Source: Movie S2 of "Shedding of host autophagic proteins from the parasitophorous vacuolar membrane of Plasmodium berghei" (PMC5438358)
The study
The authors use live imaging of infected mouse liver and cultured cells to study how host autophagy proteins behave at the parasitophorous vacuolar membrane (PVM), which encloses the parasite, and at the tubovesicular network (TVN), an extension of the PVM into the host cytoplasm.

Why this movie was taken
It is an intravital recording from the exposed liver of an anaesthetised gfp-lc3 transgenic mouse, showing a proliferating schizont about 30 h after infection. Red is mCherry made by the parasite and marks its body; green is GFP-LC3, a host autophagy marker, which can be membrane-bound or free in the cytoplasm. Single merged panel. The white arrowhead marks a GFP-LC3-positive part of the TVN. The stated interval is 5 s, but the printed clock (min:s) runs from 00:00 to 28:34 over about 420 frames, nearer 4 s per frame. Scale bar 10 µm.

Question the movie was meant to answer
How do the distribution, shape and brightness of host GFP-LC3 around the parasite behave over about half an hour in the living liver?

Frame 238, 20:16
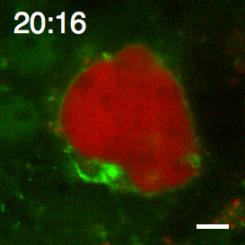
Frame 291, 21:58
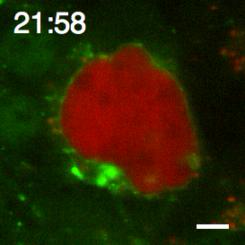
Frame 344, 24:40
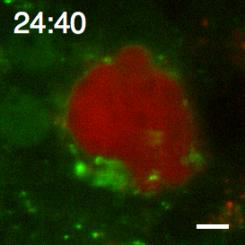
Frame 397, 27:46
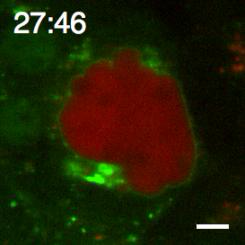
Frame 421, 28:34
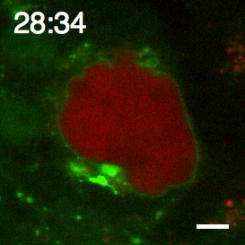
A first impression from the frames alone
LC3-bearing TVN changes from a fine meshwork to a tubule and then to a few thick bodies within minutes. Until 16:10 the indentation holds one core with loose fine meshwork. At 19:58–20:40 a curved strand joins the core to an outer arm. From 21:08 the arm ends in a thick rod, and by 24:24–25:28 the core is a set of rounded lobes beside a compact outer body, with little meshwork left. This goes beyond the depth-dependent alternation of the first 16 min, because thick bodies recur in several kinds of section after 21 min and were not seen in earlier sections. Tubules may coalesce or bead and concentrate LC3 membrane into a few reservoirs. Slow axial drift is a real rival, since sections showing the lower-lobe patches become much more frequent after 19:44.

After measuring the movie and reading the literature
A malaria vacuole strand thickens within minutes
In one infected mouse liver cell, a thin LC3-coated strand beside a growing malaria parasite became a thick body over about four minutes, a change that holds when optical sections of similar depth are compared, though the later lobed stage could not be checked that way.

The tubovesicular network (TVN) of this 30 h schizont changes shape in one cell, but only the middle of the claimed sequence passes a depth test. By eye, mesh round one core (to frame 184) gives way to a strand (205-253), a thick rod (265-301), then lobes and a compact outer body (337-361).

What could not be tested comes first. No frame of 341-421 matches any strand-stage frame (193-260) at depth correlation above 0.92 (0 of 77). The lobed end stage is therefore seen, not depth-controlled. There is no z-stack and no membrane marker, so coalescence, swelling, LC3 inflow and z motion of the arm cannot be separated.

What was tested holds. Outer-arm thick area in frames 291-340 exceeds matched frames of 193-260 by 95 px (block interval 78-106) in 13 of 13 matched frames, and by 80 px (70-91) in 20 of 20 when matching only features next to the TVN at a looser cut-off. At the strictest local cut-off nothing matched. The odd/even null is -0.5, but one between-block null is -20 px globally and up to -32 px locally, so the margin is two- to fivefold, not unlimited. The rise is gradual from about 20:20 to 24:30, and a filament is visible in both stages.

Other results cut against the first reader's wording. The bright network spreads (area 187, 375, 506 px), mean width stays flat, and fine texture returns at the end; frames 387-421 again show strands; a two-lobed core was already present in frames 136 and 149.

The movie also has a break: the clock jumps from 16:35 to 18:36, spacing falls to 2 s and host green rises about 1.5-fold. The TVN rises by the same factor. TVN over host nucleus starts at 1.46, dips to 1.25 and ends at 1.45, so the caption's 'constant increase of GFP-LC3' is not evident after scaling, although clipping limits this.

Remodelling is the best reading (0.65), axial effects the main rival (0.25). Light stress could be its cause: it follows faster imaging, and mCherry falls by more than half. No control tests this.

None of five other movies opened shows a strand becoming a body; S6 shows slower thinning of mesh between clusters.

The source already reports network to robust tubules. Fig. 1b ends at 21:56, and the Fig. 6 model draws no such conversion. What is left as new is one strand-to-body event. The key earlier study, Grutzke 2014, could not be opened.

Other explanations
(a) Axial drift, tilt or z motion of the arm, about 0.25. For: no late frame (341-421) matches 193-260 at C>0.92; strictest local match gives 0 of 50; two-lobed core earlier at frames 136 and 149; null between blocks of 101-184 and 36-100 is about -20 to -32 px. Against: all matched frames agree in sign, effect larger than every null, shared filament.
(b) Acquisition or display change at 18:36, about 0.05 for the strand-to-body step (host nucleus steady at 51-53 then), but it accounts for most brightening across the gap (TVN x1.5, cytoplasm x1.5, nucleus x1.6).
(c) Saturation making structures look fat, about 0.05; clipped pixels increase, but the threshold lies well below clipping.
(d) As a CAUSE of real change: light or tissue stress, about 0.25. For: follows 2-s imaging with 5 mW 489 nm light; mCherry falls 240 to 103. Against: host puncta 5 to 6.5, though 8 at the end; schizont intact; S7 stable at 5 s, but in culture. No low-light control exists.

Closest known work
PMC5438358 (opened; the source) is nearest: same movie, network to robust tubules with LC3 accumulating. Left as new: the later strand-to-thick-body step (1 cell), the depth check, and the finding that net LC3 gain is not evident after scaling to the host nucleus.
PMC5995216 (opened in passages): review; continuous TVN with dynamic tubules and stationary clusters, no conversion in the passages read.
PMC8236947 (opened in passages): P. vivax TVN clusters, tubules, vesicles, counted in fixed cells.
PMC4518229 (opened in passages): blood-stage P. berghei vacuolar tubules live, with loops, budding and collapse on fixation.
Grutzke et al. 2014 (Traffic) was not available and may already show tubule-to-cluster conversion. PMC5571950, PMC11582615, PMC6538699, PMC13072298: search abstracts only, not opened.

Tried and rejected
A row-wise filament detector failed its positive control (an earlier version found nothing), so the filament is used by eye only. Mean width and component number did not separate the stages. The opening metric is unreliable in frames 1-100 (haze) and 185-191 (gain in transition). Red area was not used as growth because early red is near clipping. A search on light damage gave nothing specific. Weakly matched comparisons (C 0.80-0.88; a check: 341-386 minus 193-260 +95, 387-421 minus 1-184 +60) are not counted as evidence because they fail at C>0.90-0.92.

